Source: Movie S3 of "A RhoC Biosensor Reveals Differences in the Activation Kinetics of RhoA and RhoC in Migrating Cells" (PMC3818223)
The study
The authors built a FRET biosensor for the small GTPase RhoC (RhoC FLARE.sc) and used it, with an existing RhoA biosensor in separate cells, to compare where and when the two proteins are active in mouse embryonic fibroblasts (MEFs).

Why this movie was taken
It is one of two example movies of RhoC activity at the edge of a MEF; two matching movies show RhoA. The cell is plated on fibronectin (5 µg/ml in the caption) and no drug or stimulus is mentioned. The biosensor is a single chain: a ROCK1 Rho-binding domain, Cerulean, Venus and full-length RhoC. Binding of active RhoC to the domain raises FRET. Single panel; colours show the FRET/CFP ratio, not protein amount. The caption mentions a colour bar, but none is visible in the frames supplied; white/red is taken to be high and purple/black low. Black outside the cell is background. 40X, 2x2 binning, one frame every 10 s, original sequence 20 min (file has about 110 frames). Scale bar 10 µm.

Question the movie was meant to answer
Where in the cell is RhoC active, and how does that activity change over time as the cell edge moves?

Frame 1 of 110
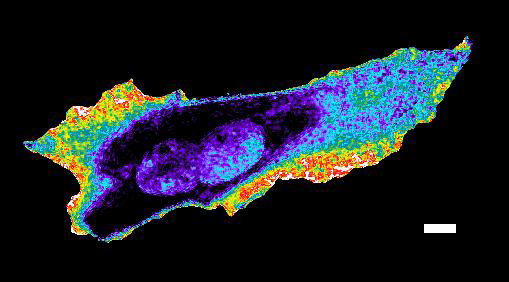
RhoC works as a membrane-linked switch: exchange factors (GEFs) load it with GTP, GAPs promote GTP hydrolysis, and RhoGDI holds inactive RhoC in the cytosol. From other work, active RhoC can engage ROCK, which promotes myosin contraction and, through LIM kinase, restrains cofilin, and formins, which build actin filaments. It could therefore support either protrusion or retraction, so the movie asks when RhoC turns on relative to edge movement. Because donor and acceptor share one chain, the ratio reports the active fraction of the sensor rather than local protein abundance or cell thickness.

This fibroblast, spread on fibronectin and roughly 145 µm long, already has RhoC activity concentrated at its periphery. Activity is highest in a band several micrometres deep along the broad lower flank and around the ragged lamella at the opposite end, and falls inward. The large fan-shaped lamella is intermediate, with only patchy activation at its rim, while the smooth flanks beside the cell body carry little, so activation is regional. The perinuclear cytoplasm is lowest. Two nuclear profiles, probably a binucleate cell, read slightly higher, but RhoC signalling there is doubtful. The very highest pixels at the thin margin may partly be ratio noise. One frame cannot show which edges are advancing.

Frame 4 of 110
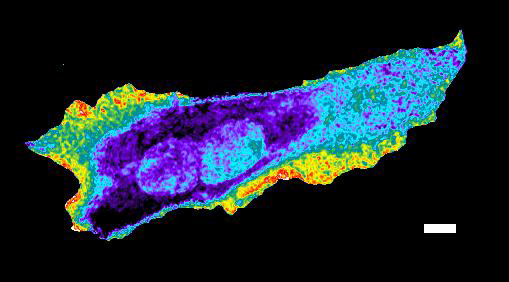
The RhoC activity pattern keeps its layout over these 30 s, but the contrast between edge and interior shrinks. Sensor activation eases along the broad lower flank and in the opposite ragged lamella, where the near-maximal margin readings almost vanish within 20 s, while the perinuclear cytoplasm and both nuclear profiles rise. GAPs could be switching off RhoC at the margin, but a simultaneous rise in the nuclei is hard to explain by local signalling. Softer focus or a ratio-processing shift could contribute, so I would not read this as a cell-wide change in RhoC.

The regional differences are more trustworthy: the lower flank stays well above the fan-shaped lamella, and its strongest activation now lies mainly in the segment nearer the cell body. Edge movement is small and mixed. The ragged lamella's upper lobe pushes out by 2–3 µm, mostly in the first 20 s, while its RhoC reading falls. The fan's outer corner draws back about 2 µm as its pointed spur lengthens beside it, and its rim patches weaken. This interval therefore does not yet link RhoC activation to protrusion or retraction.

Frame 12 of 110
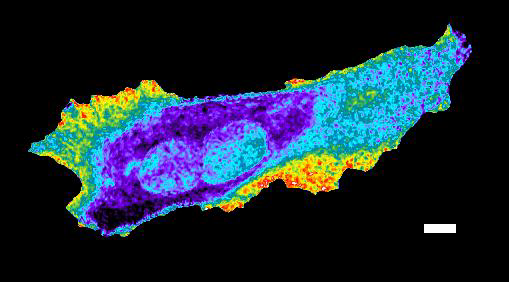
RhoC activity is now coupled to edge advance in some places but not others. Over these 80 s the middle of the broad lower flank pushes out by about 2–3 µm, and its strongest activation shifts along the flank into that bulge. A new lobe grows from the ragged lamella with high activity at its rim, and a small active protrusion builds gradually on the upper flank. Active RhoC there could support formin-driven actin assembly, or ROCK–myosin tension behind the edge; the ratio cannot distinguish them.

The fan's outer end reverses its earlier withdrawal, extending irregular projections with low to intermediate RhoC activity. High RhoC is therefore not needed for every extension here, and Rac- or Cdc42-driven Arp2/3 assembly is a plausible alternative. At the ragged lamella's lower corner, activation fades while the margin draws back slightly. The nuclei and perinuclear cytoplasm keep rising gradually, which still looks more like drift than signalling.

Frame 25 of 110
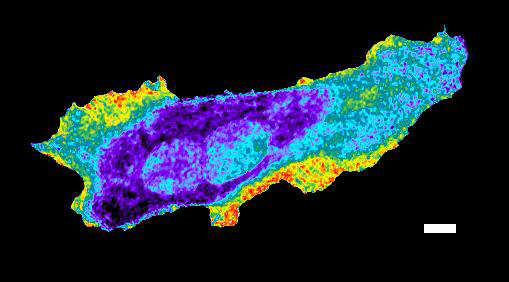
RhoC activation now follows the life of individual protrusions. On the lower flank beside the cell body, a bump that was already active at frame 12 grows steadily into a blunt protrusion, advancing about 5 µm in 130 s. RhoC stays near the top of the range as it extends, then falls in its outer corner. The neighbouring bulge, by contrast, has stopped advancing and has lost its peak activation. GEF-driven RhoC loading during extension, followed by GAP-mediated switch-off, would fit, though the ratio shows neither directly.

The fan's upper rim pushes out a lobe by 4–5 µm, and its band of active RhoC broadens as the lobe grows, so activation here accompanies advance rather than clearly preceding it. Its end also fills in a concavity with little RhoC activity, again pointing to another actin-assembly route, while its lower corner withdraws by about 3 µm.

The nuclear signal no longer rises, which further weakens a signalling interpretation.

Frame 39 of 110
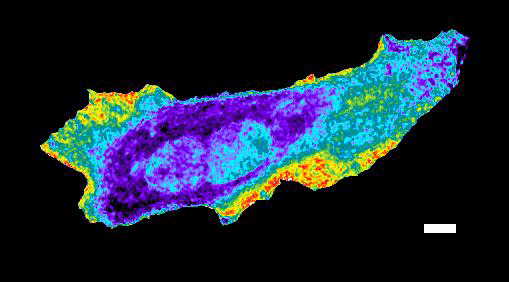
RhoC now becomes active at withdrawing as well as advancing edges. In the ragged lamella, the upper rim first pushes out about 3 µm with peak activation along its new margin, then stalls. Its pointed tip meanwhile draws back about 2–3 µm, and the concave margin below retreats more slowly; RhoC activity rises at both. At the fan's upper lobe, the side facing the cell body draws in by 2–3 µm and steepens, leaving only a narrow active band on the retreating edge, while the lobe's outer part turns into a corner with little activity. ROCK–myosin contraction is a plausible output in these places, while formin-driven assembly may dominate where the edge advances.

The blunt protrusion loses RhoC activity from its tip inward. Its rear side draws in by nearly 3 µm, so it narrows, but it barely shortens: switch-off goes with thinning rather than immediate collapse. Activation persists at its base, where the adjoining margin fills in by 2–3 µm. The neighbouring bulge regains high activity while drawing back slightly, so activity there does not simply track extension. The fan's end stays low as its upper corner reshapes.

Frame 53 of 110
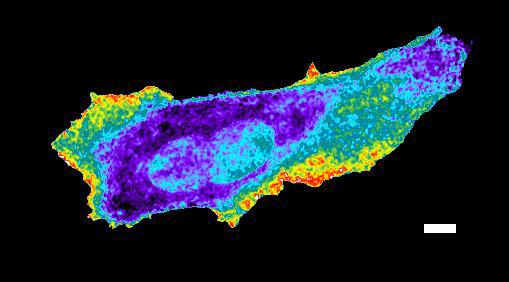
RhoC activation persists and spreads where the ragged lamella withdraws, although the lower-flank bulge remains the most active margin. The lamella's pointed tip and lower corner each draw back about 3 µm, while activity spreads along the margin between them. This supports a ROCK–myosin contribution to retraction, although contractility itself is not measured. The fan's upper corner behaves differently: as it collapses by about 5 µm, mostly in the first 70 s, its narrow active band fades. The fan's outer part falls further too, yet its lower margin only dips by about 1 µm and then recovers, so the loss here is confined to the upper corner. Retraction does not require high RhoC everywhere.

The upper-flank bump first flattens, then rebuilds over about 90 s and sharpens into a narrow spike of 3–4 µm, about half of that height coming in the last 20 s. RhoC was already active at its base and fills the spike, which would suit formin-driven assembly. The blunt protrusion regains RhoC activity at its tip as it narrows, with little net extension, so the earlier switch-off was reversible. The neighbouring bulge keeps its peak activation nearer the rim without advancing.

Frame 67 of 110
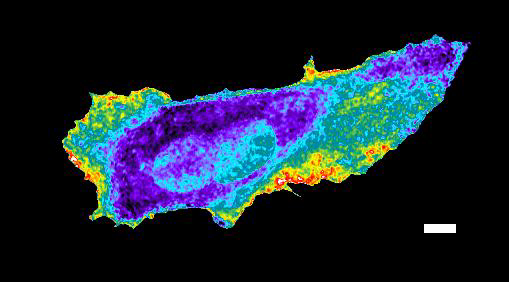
RhoC activity stays high while the ragged lamella withdraws, but its peak narrows to part of the edge. The pointed tip draws back steadily by 3–4 µm and blunts, and the lower corner withdraws by about 3 µm. The margin just below the tip keeps near-maximal activity, whereas the upper rim barely moves and dims. On that lower margin a small, highly active corner stands out for a little over a minute and is then absorbed; it advances by less than 1 µm and stands out mainly because its neighbours withdraw. ROCK–myosin tension acting against a lingering adhesion could give this uneven retreat, though adhesions are not seen.

Elsewhere, movement and activation separate. The upper-flank spike survives and lengthens by about 2 µm while RhoC falls at its tip, so sustained peak activity is not needed to maintain it. The blunt protrusion's tip dims, brightens, then drops to low activity without clear net shortening. Toward the fan, the lower flank fills in by about 2 µm with mostly intermediate activity at the new margin. The fan's low-activity end narrows as its upper spur and lower corner retract. A thin fibre, probably a filopodium, emerges below the active bulge, too thin for a reliable ratio.

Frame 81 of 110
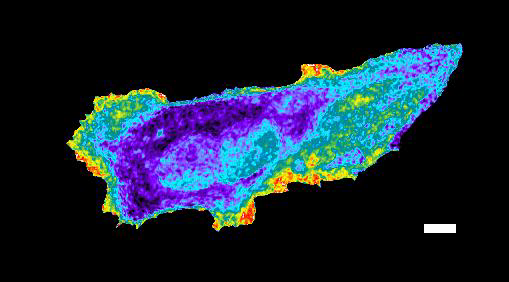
RhoC activity returns where two quiet protrusions resume growth. On the upper flank the spike lengthens a little more, then thins and disappears within about 80 s, while its base broadens into a blunt lobe and regains near-peak activation. The lower blunt protrusion first recovers activity at its tip, then fills out by about 4 µm toward the neighbouring bulge, peaking on that advancing side in the last 50 s. This rise during expansion suits formin-driven assembly, although Rac could do the pushing. Earlier switch-off therefore left both sites able to reactivate.

A low-activity patch opens inside the lamella just behind the active bulge in the last minute, while the rim outside it stays active. Local RhoC inactivation or a fluid-filled vesicle excluding the sensor could both produce it.

The ragged lamella's lower corner retracts about 4 µm, mostly in the second half, while RhoC stays high along the withdrawing margin above it. The nuclei creep toward the fan by only about 1 µm, much less than the edge moves, so retraction here is mainly local. The fan's lower margin retreats with little or fading activity, leaving a low-RhoC corner, so the two withdrawing ends still differ.

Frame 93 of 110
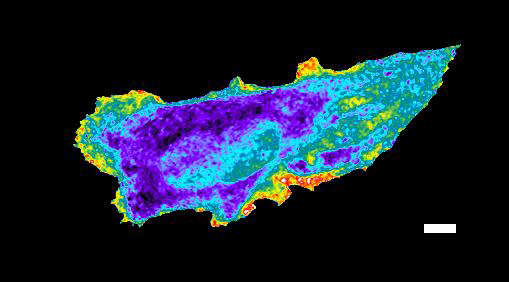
RhoC activation now outlasts a protrusion's growth: the blunt lower protrusion, which had just filled out, loses its expanded outer corner early in the interval, drawing back about 3 µm, most of it within 20 s. Activity stays high on the remaining rim and ends near the top of the range in a small spot. Extension and collapse thus share high RhoC, perhaps with output shifting from formins to ROCK–myosin. The margin between it and the active bulge then pushes out a new active lobe, mostly in the second half.

Behind the bulge the low-activity patch grows into two, each several micrometres across, while the rim keeps its peak. Macropinosomes read low inside in another RhoC cell from this study, so swelling vesicles are a good alternative to RhoC inactivation.

On the upper flank beside the cell body, a small protrusion rises about 3 µm with intermediate RhoC, and the neighbouring lobe sharpens outward while activity eases.

The ragged lamella's tip rounds off and retreats about 2 µm as its peak activation fades, and the margin below it withdraws farther, 3–4 µm, at intermediate RhoC, cutting a waist there. The fan's lower margin also retreats, by up to 3 µm, absorbing its low corner, but its outer part rises to intermediate activity. The perinuclear cytoplasm does not follow, so uniform drift is unlikely, and the earlier contrast between the two withdrawing ends weakens.

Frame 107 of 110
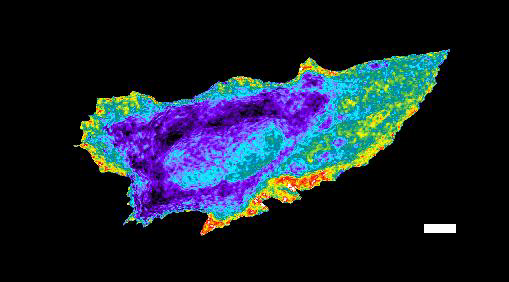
RhoC activation now spreads along the fan's lower rim, which had been quiet. Activity rises progressively from the active bulge toward the fan's end while that margin edges back by 1–2 µm; the outermost end gains none, first thins, then draws back about 4 µm, mostly in the last 60 s. A ROCK–myosin contribution is possible along the rim, so low RhoC was a passing state there rather than a fixed property.

Beside the cell body on the lower flank, the small active corner left by the collapsed protrusion regrows into a pointed extension of 3–4 µm, mainly in the last 50 s, with RhoC near peak. The lobe by the bulge also lengthens by about 3 µm, fitting formin-assisted growth. The low-activity patches behind the bulge shrink and break into smaller rounded spots, as shrinking or dividing vesicles might. The small upper-flank protrusion broadens into a rounded lobe with only a thin active rim, while its neighbour narrows and loses activity at its base.

Below the ragged lamella, the waist withdraws by a further 4–5 µm and a side projection is resorbed, with RhoC at the margin only low to intermediate, so withdrawal again occurs both with and without high RhoC.

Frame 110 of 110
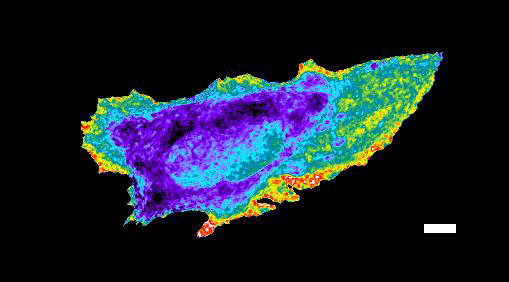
RhoC stays near peak while the pointed extension beside the cell body grows by about another 1 µm over these last 30 s, with activation filling it from tip to neck. The neighbouring projection toward the bulge lengthens steadily by about 2 µm along a narrow cleft, with high activity along its cleft-facing edge. Both suit formin-assisted growth, though Rac could supply the push.

The fan's end draws back a further 2 µm or so, fastest in the final 10 s, and its extreme tip reads low even though the active band along its lower rim persists. ROCK–myosin tension from that rim might help pull the tip in, but RhoC at the tip itself is not needed. At the ragged lamella, a thin filopodium-like fibre shortens and is lost.

Across the movie, RhoC activity is concentrated in a shifting peripheral band. In this cell it is higher on average where the edge advances: about half of the advancing margin is highly active, against a fifth to a third of the withdrawing margin. The overlap is large, though, and local activity is only weakly tied to edge speed, so a high level alone does not tell which way an edge will move.

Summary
RhoC is a GTP-dependent switch that GEFs turn on and GAPs turn off. From other work, active RhoC can drive formin-based actin assembly and ROCK–myosin contraction. In this fibroblast, RhoC activity stays concentrated in a peripheral band several micrometres deep, lowest in the perinuclear cytoplasm, while its hot spots move.

By 4:00 (frame 25), RhoC is highly active in a blunt protrusion growing from the lower flank. By 8:40 (frame 53), that protrusion has lost and regained activity, the upper flank has sent out an active spike, and the ragged lamella is withdrawing with high RhoC along its margin. The fan's upper corner has collapsed with little activity. By 15:20 (frame 93), the blunt protrusion has refilled and partly collapsed, keeping an active spot. By 18:10 (frame 110), a pointed active extension has grown there, activity has spread along the fan's slowly retreating lower rim, and the fan's end has drawn in. The cell has shortened from about 145 to 117 µm and lost about 13% of its spread area.

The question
The movie answers "where" clearly and "how it changes" partly. RhoC is most active at the cell margin, in discrete, shifting regions (frames 1, 25, 53, 93 and 110). Activity often rises or persists as an edge advances: the blunt protrusion by frame 25, the spike by frame 53, the pointed extension by frame 110. It is also high along the withdrawing ragged lamella (frames 39–67), while parts of the fan advance or withdraw with little (frames 12–53). On average this cell's advancing margin is more active than its withdrawing margin, and the weak link between activity and edge speed is strongest within about 30 s of the movement. The other RhoC example cell does not show the same lean, so it may not generalise. Causation, a firm order of events and comparison with RhoA need edge tracking with cross-correlation across many cells. The thinnest margins are prone to ratio noise, and the first 20–30 s include a fall in edge–interior contrast that may not be biological.

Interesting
1. Protrusion sites reactivate. The lower blunt protrusion and upper-flank spike site lose and regain RhoC activity, possibly because GEFs or adhesions persist there. Recurrence is clear; the cause is a guess. Image a tagged GEF or paxillin alongside the sensor, or activate RhoC locally with light.

2. The ragged end retreats by about 18 µm, but the nuclei move only 5–7 µm toward the fan, gradually, as their profiles become harder to separate. Myosin tension could pull both, with the edge retracting mostly on its own. The movement is clear; the mechanism is uncertain. Label nuclei and myosin light chain, then inhibit ROCK or deplete RhoC.

3. Low-activity patches open directly behind the active bulge from about 12:40–13:00 (frames 77–79), are largest around frames 91–94, then break into smaller rounded spots that partly remain at frame 110. They could be vesicles, since macropinosomes read low inside in another RhoC cell of this study, or zones of GAP- or RhoGDI-mediated inactivation, or thicker cytoplasm distorting the ratio. The patches are clear; their identity is a guess. Test with transmitted light, a fluid-phase dye, a GTPase-binding-dead sensor, and GAP depletion.

